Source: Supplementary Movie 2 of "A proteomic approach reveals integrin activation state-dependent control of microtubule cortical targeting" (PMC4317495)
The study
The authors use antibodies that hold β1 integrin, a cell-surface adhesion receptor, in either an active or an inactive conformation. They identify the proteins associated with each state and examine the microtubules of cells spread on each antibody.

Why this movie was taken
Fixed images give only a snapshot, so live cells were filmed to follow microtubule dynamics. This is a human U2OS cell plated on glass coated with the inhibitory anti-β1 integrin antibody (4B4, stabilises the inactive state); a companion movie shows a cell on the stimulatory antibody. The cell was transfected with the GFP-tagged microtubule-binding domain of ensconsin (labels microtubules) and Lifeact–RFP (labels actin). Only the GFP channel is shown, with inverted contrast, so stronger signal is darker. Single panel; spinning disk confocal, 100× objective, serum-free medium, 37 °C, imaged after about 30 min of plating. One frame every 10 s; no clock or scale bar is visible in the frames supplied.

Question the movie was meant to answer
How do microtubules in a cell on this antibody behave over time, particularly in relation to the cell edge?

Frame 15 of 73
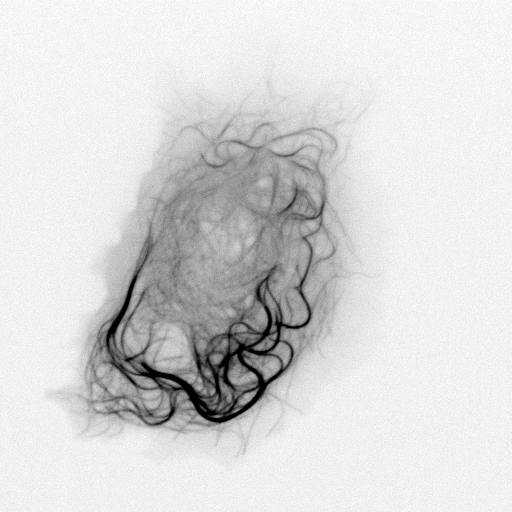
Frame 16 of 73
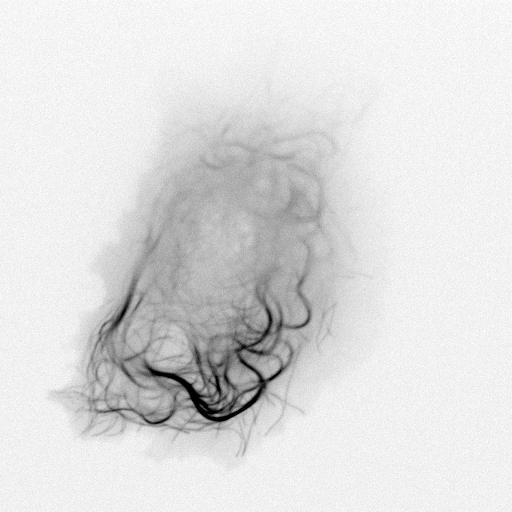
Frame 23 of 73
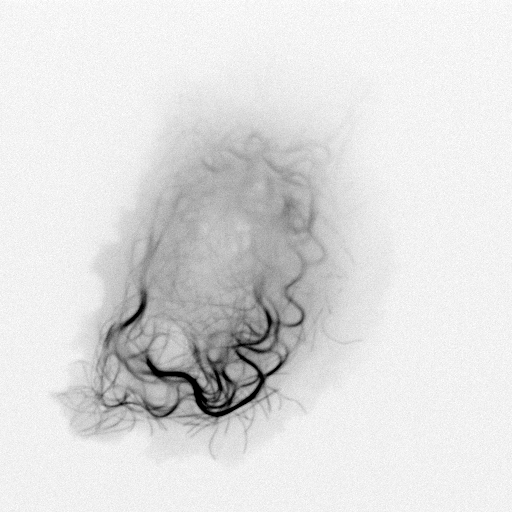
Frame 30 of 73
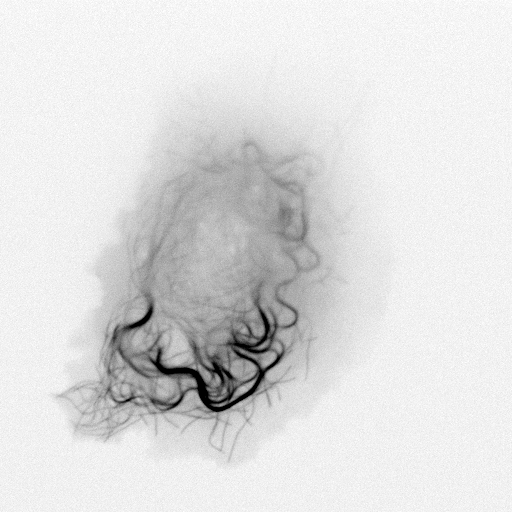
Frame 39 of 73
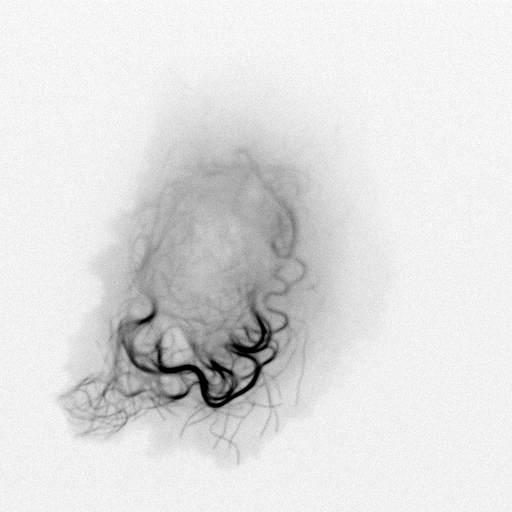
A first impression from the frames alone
Thick bundles form a near-continuous belt around the cell body that buckles and shrinks inward, resembling platelet marginal-band coiling. Seen: the single higher focal plane at frame 15 shows the U, flank bundle and zigzag as one connected belt partly enclosing the nucleus. Over the following minutes the belt folds at many sites and contracts, with its contour mostly traceable. Known: in platelets the microtubule marginal band coils and is compressed during activation, with motor sliding and actomyosin contraction both implicated. Inference: a poorly adherent spread cell may build a similar belt. The force could be outside compression by actomyosin or internal, from motors sliding microtubules so that the belt becomes too long for its perimeter. The notes treat the folds as separate local events; a belt would explain why they occur together. The companion cell also has curved bundles, so the belt may not be specific to inactive β1 integrin.

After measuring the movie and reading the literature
Microtubule bundles crumple inward while cell stays spread
In both filmed U2OS cells (one per antibody) the microtubule network was steadily gathered inward and bent while the cell outline shrank much less; a closed, platelet-style ring was not demonstrated in either, and what pulls the network in was not tested.

Two limits come first. Whether the bundles form one closed belt could not be tested, because there is no z-stack or polarity marker, and what moves them could not be tested, because there is no actin movie or inhibitor.

What is seen: a spread U2OS cell on the inhibitory β1 antibody gathers its microtubules inward for the length of the movie, and thick bundles fold as they go. The flanks converge and the U at the bottom rises. Points seeded on bundles lose about 38% of their enclosed area between frames 16 and 53, with a synthetic contraction correctly recovered. The footprint changes by about 2% from frame 16 to 58, and 8% over nearly the whole movie. The straight flank bundle kinks and hooks over.

The belt is less secure. Frame 15 is a genuine one-frame focal excursion in which a nearly closed bright path circles the nucleus, but the same search scores higher in the companion's dense mesh. The flank fans into thin strands before the U, and the heavy join is clear only later. Sites do not act in step: the U contracts first, flank and zigzag after about frame 9, the inner bundle after about frame 16; the far end stalls and the corner lobe first expands. The U's traced contour shortened with its chord, an inconclusive result that does not support simple buckling.

The companion cell on the stimulatory antibody has no discrete belt, yet its network contracts to 0.59 of its area, at about half the rate, with curling microtubules and an 11% smaller footprint. So contraction is seen in 2 of 2 cells; the rate difference rests on one cell each.

The best inference is centripetal drag by actomyosin on a weakly anchored array (about 60%). The paper invokes retrograde actin flow on this antibody, and cytochalasin D partly restores peripheral microtubules. Fig. 6a shows actin overlapping the flank bundle. Against it: the movement is not uniform, speeds inside and outside the U match only loosely, and the rescue is partial. Motor sliding, known to bend microtubules elsewhere, body rounding and probe-induced bundling remain open. Platelet coiling involves a submembranous ring driven by sliding or cortical tension; its defining features are not shown here.

The passages read use this movie only for residence at the edge. The recorded Lifeact channel would decide: under drag, actin and bundles should move inward together.

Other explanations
1. Internal motor sliding lengthens bundles until they buckle, about 20% as main driver. For: dynein dominates bending in LLC-PK1 and Y-27632 had no effect there (PMC4790857); unequal local timing fits local forces. Against: array area shrinks and outer microtubules also move in; U contour did not lengthen (weak test).
2. Closed marginal-band-like belt compressed by the cortex, about 7%. For: frame 15 gives a nearly closed path and several sites fold. Against: footprint nearly constant, staggered onset, lobe expansion, loose flank-U link, non-discriminating continuity test.
3. Body rounding or lifting, phototoxicity or probe-induced bundling, about 13% as main driver. For: far end progressively leaves focus and the upper halo grows; both imaged cells carry the same 3xGFP ensconsin probe. Against as sole cause: footprint stays spread. No untransfected live control exists.
4. Stage or focus drift alone: rejected; opposite sides converge, and frames 14 and 16 agree across the focus jump.

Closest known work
Nearest opened: PMC4790857 (opened): microtubule bends form by dynein pulling toward pinning points in LLC-PK1, and it cites retrograde actomyosin flow as a cause of buckling. Same: microtubules bend inside spread cells; differs: single microtubules and local bends, not whole-array contraction with thick bundles. What is left as new: only that arrays of thick bundles contract and fold in 2 of 2 U2OS cells on integrin antibodies.
PMC2139796 (Waterman-Storer and Salmon 1997; not opened, known here from the citing sentence): actomyosin retrograde flow of microtubules in the lamella. Same: inward carriage; differs: substrate and bundles.
PMC6678703 (opened): platelet marginal band expands by dynein sliding and coils to the centre. Differs: submembranous ring in an anucleate cell.
PMC5860797 (opened): models coiling from overcurvature and cortical tension. Differs: closed ring and 3D coiling, neither shown here.

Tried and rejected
Contour-versus-chord test of inextensible buckling: landmarks slid, zigzag trace failed around frames 40-46, and the U result (contour shortening with chord) did not support it. Convex hull of thresholded bundles: too noisy because of lobe fragments. Closed-path continuity: dense companion scores higher. Bundle mass or thickening: saturation prevents it. Actin co-movement: Lifeact movie not supplied.

